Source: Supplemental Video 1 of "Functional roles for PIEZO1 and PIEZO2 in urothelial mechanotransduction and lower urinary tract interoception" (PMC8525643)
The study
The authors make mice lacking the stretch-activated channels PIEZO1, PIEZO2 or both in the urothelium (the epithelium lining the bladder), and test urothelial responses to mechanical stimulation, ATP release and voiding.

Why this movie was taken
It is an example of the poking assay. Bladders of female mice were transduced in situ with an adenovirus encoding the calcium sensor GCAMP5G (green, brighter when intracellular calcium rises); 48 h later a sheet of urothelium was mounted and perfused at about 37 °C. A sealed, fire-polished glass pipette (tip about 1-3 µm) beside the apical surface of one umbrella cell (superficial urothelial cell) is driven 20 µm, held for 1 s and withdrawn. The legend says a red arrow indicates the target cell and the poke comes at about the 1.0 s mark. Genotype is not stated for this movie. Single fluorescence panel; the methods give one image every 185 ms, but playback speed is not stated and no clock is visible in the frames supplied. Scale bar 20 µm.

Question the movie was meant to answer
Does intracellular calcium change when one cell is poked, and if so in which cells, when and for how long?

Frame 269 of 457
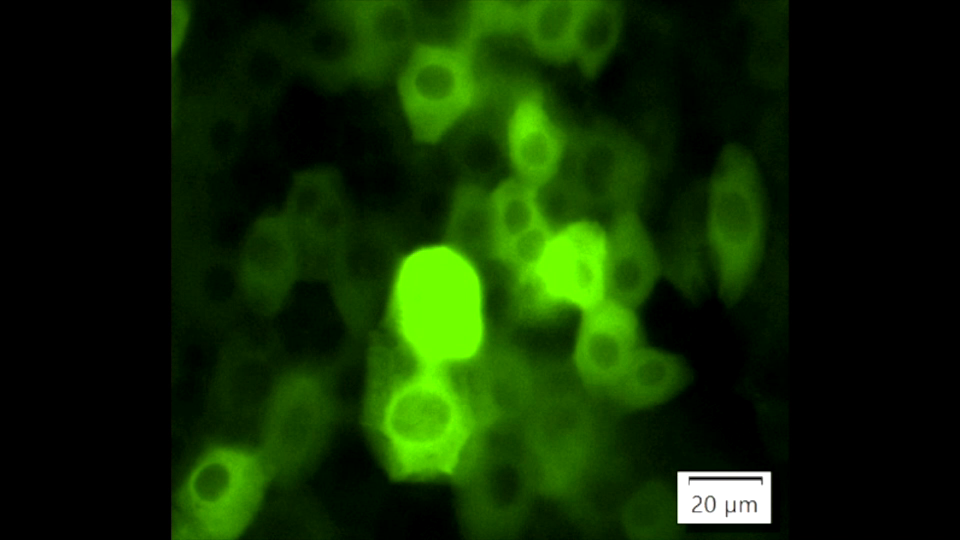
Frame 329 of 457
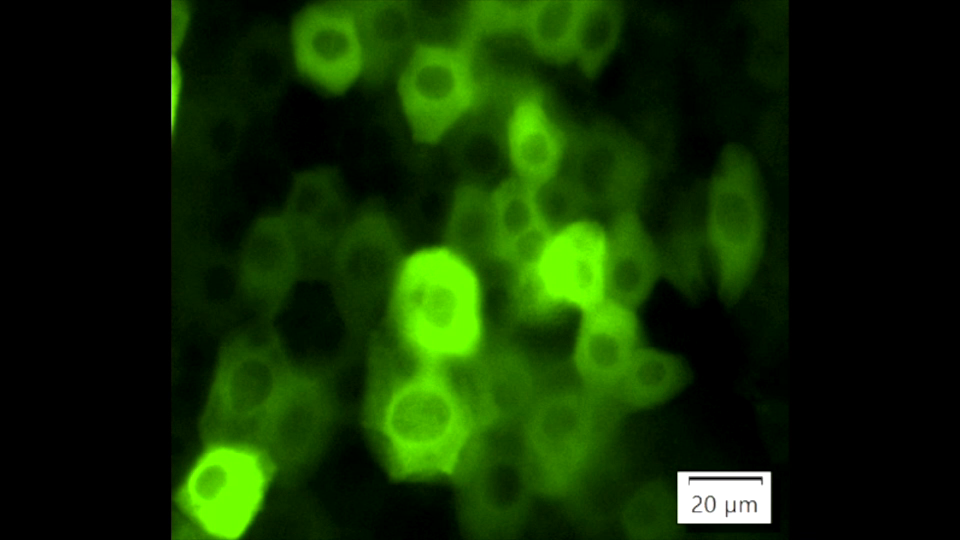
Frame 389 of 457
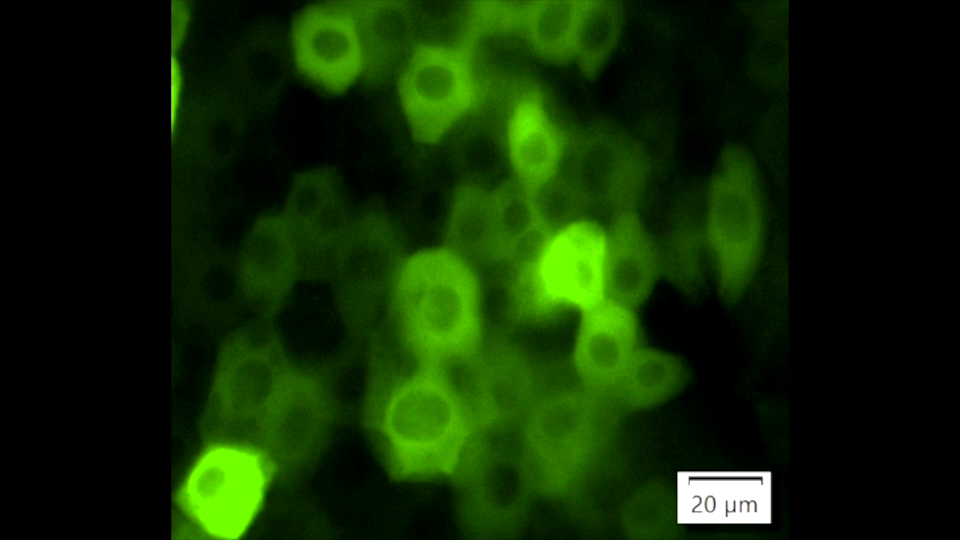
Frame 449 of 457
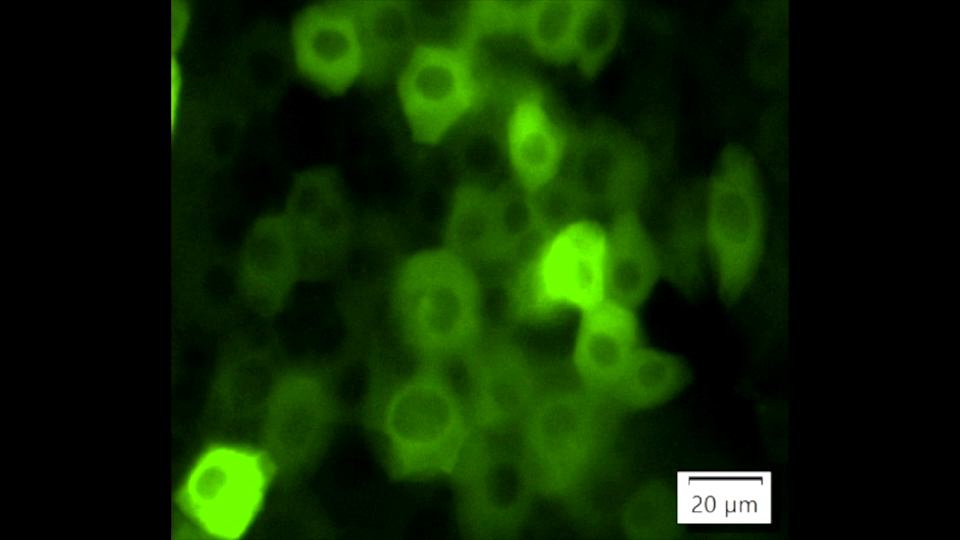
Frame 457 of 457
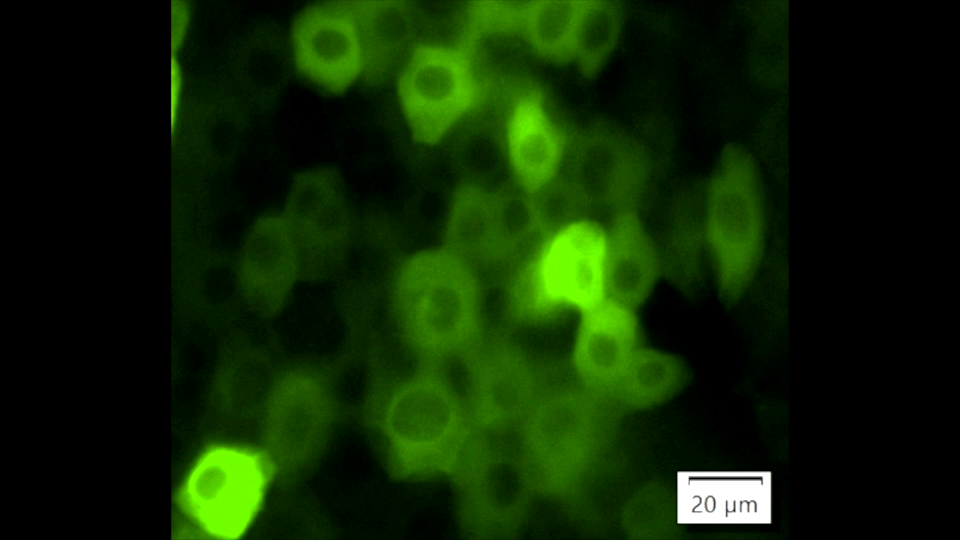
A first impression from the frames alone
A small spot in the poked cell leaves saturation before the nucleus, then becomes a bright crescent that was absent before the poke. Seen: as the target begins to clear, the first dark point is a small spot a few micrometres across beside the nucleus (about frame 287, clearer at 300-339), not the nucleus itself. From about 404 a slightly brighter curved patch occupies roughly that site and seems to notch the nuclear outline. At frames 1-36 the nucleus is a plain oval with no such feature. The spot lies near where dark pipette streaks crossed the cell at frame 40, allowing for displacement of the cell. Inference: it could be a lasting mark of contact, such as an indented or folded membrane, a repair patch, a vesicle cluster or a dented nucleus with altered local calcium clearance. Saturation may also simply have hidden an organelle or second nucleus already there. The earlier notes treat recovery only as a whole-cell decline.

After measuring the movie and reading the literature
Poked cell keeps a small fading internal mark
In the one bladder-lining cell poked in this movie, a spot about 3 micrometres wide beside the nucleus gave a weak calcium signal that evened out over a few seconds, and the nucleus was left notched; this may be a refilling dent near the probe, but the cause was not tested.

The limits first: this is one cell, one poke and one movie, with no structural label, and saturation hides frames 44-276. The cause of what follows is untested.

When the poked umbrella cell recovers, one place clears first. A patch roughly 3 µm wide, beside the nucleus on the arrow side, leaves saturation from frame 277, the nucleus only around frames 307-314. At frame 344 it stands 1.7-fold above its own pre-poke level, against a cytoplasmic median of 3.1-fold. The deficit fades but is not gone by frame 457. The one unpoked responder that could be measured has no comparable interior spot. The first reader's spot is real in 1 of 1 poked cells.

The crescent needs correcting. It is not the spot transformed but a strip about 3 µm away, visible as a local maximum by frame 322. It never brightens; it dims more slowly, on what was the edge of the nucleus. The nucleus was a smooth oval before the poke and is narrower and notched at frames 412-457; two of two segmentable unpoked nuclei did not notch. Nor was the site featureless beforehand: it was the brightest cytoplasm sampled in the cell.

A real calcium hollow is implausible, since calcium and a soluble sensor should mix over 3 µm in well under a second (established knowledge). Two explanations remain close. In the first, the pipette displaced or dented material near the nucleus and cytoplasm flowed back. The dark patch in the acquisition showing the pipette, corrected for approximate recoil, falls near the spot. But the refilling curve that fits the spot also fits ordinary cytoplasm better than a line, so it is weak evidence, and it fits the crescent worse. In the second, a vesicle cluster or sensor aggregate was already there, fluorescent but calcium-insensitive. That model predicts the spot's pre-poke brightness almost exactly, 80 against 81, but overpredicts the crescent, 105 against 61, so something also moved. A poke pushing an existing cluster would combine them. I give local deformation about 45%, a pre-existing structure 40%.

Nothing here tests membrane rupture or repair. The paper reports whole-cell signals and says the cells were not damaged. Figure 2E is too coarse to show the feature, and Figure S3 holds only whole-cell traces. The nearest paper opened concerns a force-induced actin rim at the nucleus in other cells. Unsaturated recordings over many pokes, with a membrane dye and a calcium-insensitive label, would decide it.

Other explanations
1. A pre-existing perinuclear structure (Golgi, vesicle or lysosome cluster, or sensor aggregate) with calcium-insensitive fluorescence that displaces responsive cytoplasm, moved 1-2 µm toward the nucleus; about 40%.
For: the site was the brightest sampled cytoplasm before the poke. Regression over f344-457 gives slope 0.44, intercept 47 and predicts 80 at the pre-poke level, where 81 was measured. Spot and crescent form one low-slope, high-intercept patch. The crescent fits a line better.
Against: the crescent is predicted at 105 where 61 was measured, and the pre-poke patch reads only 84, so something moved or was added. The notch is new. No organelle label exists.
It overlaps with the favoured account: a poke can push a cluster.
2. Optical or display artefact (saturation, focus or tilt, compression); about 10%.
For: saturation shrinks an unpoked lower-left nucleus from minor axis 28.1 to 22.6 px. Unpoked cells show dark spots of similar depth (relative DoG about -0.09), though those measured are inside nuclei. Local tilt of the poked cell was not testable.
Against: the late target is unsaturated; upper-field alignment is 0.05 px; the spot is static; two unpoked nuclei are unchanged.
3. Membrane wound, repair patch, or second nucleus hidden by saturation; about 5%.
Against: a second nucleus should have been dark before the poke, and the site was bright. No membrane or leak marker tests a wound. The authors report repeated responses as evidence of no damage.

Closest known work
Nearest opened: PMC12868199. It describes a transient (1-5 min) perinuclear actin rim after external force and calcium influx, citing Shao et al. 2015. Same: force and calcium change something at the nuclear edge. Differs: actin rather than a cytosolic sensor, whole rim, other cells. Left as new: a one-sided weak-response spot and nuclear notch in a poked umbrella cell, n = 1, cause untested.
Shao 2015 (PMC4443368): tried, not in the open collection.
PMC10161044 (opened): laser-wounded endothelial cells lose early endosomes near the wound, with no large patch recruited. Differs: rupture and organelle markers.
PMC11734767 (opened, keyword search only): PIEZO poking parameters by patch clamp; nothing found on nuclear or contact marks.
PMC13742616 (opened, short record only): urothelial PIEZO knockout preprint; no match on poking.
Abstracts only: PMC3161059 and PMC3299716, umbrella-cell vesicles, candidate pre-existing structures; PMC5960674, indentation by optical tweezers evokes calcium transients.

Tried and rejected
Spot turning into crescent: rejected, fixed sites about 3 µm apart that coexist from f322. Crescent brightening: rejected, it only declines more slowly. Refilling fit as proof of a dent: rejected, it also wins in ordinary cytoplasm. Drift: upper field 0.05 px; the box below the target gave 3-4 px with responding neighbours changing the image, so it was not used. Shifted ratio test peaked at the box edge, uninformative. Target nuclear segmentation merged with neighbouring dim regions at f374 and f404 and failed or was unreliable around f329-404. Nuclear controls: of ten unpoked nuclei seeded in a check, only lower-right and bottom gave closed, unsaturated outlines both before and after; lower-left is saturated late, the others failed or reached the box edge. The cell below could be segmented only late. A check's 'distinct acquisitions' filter kept 75 changes, including probable compression refreshes, so acquisitions were not counted from it. A check failed on a missing module.

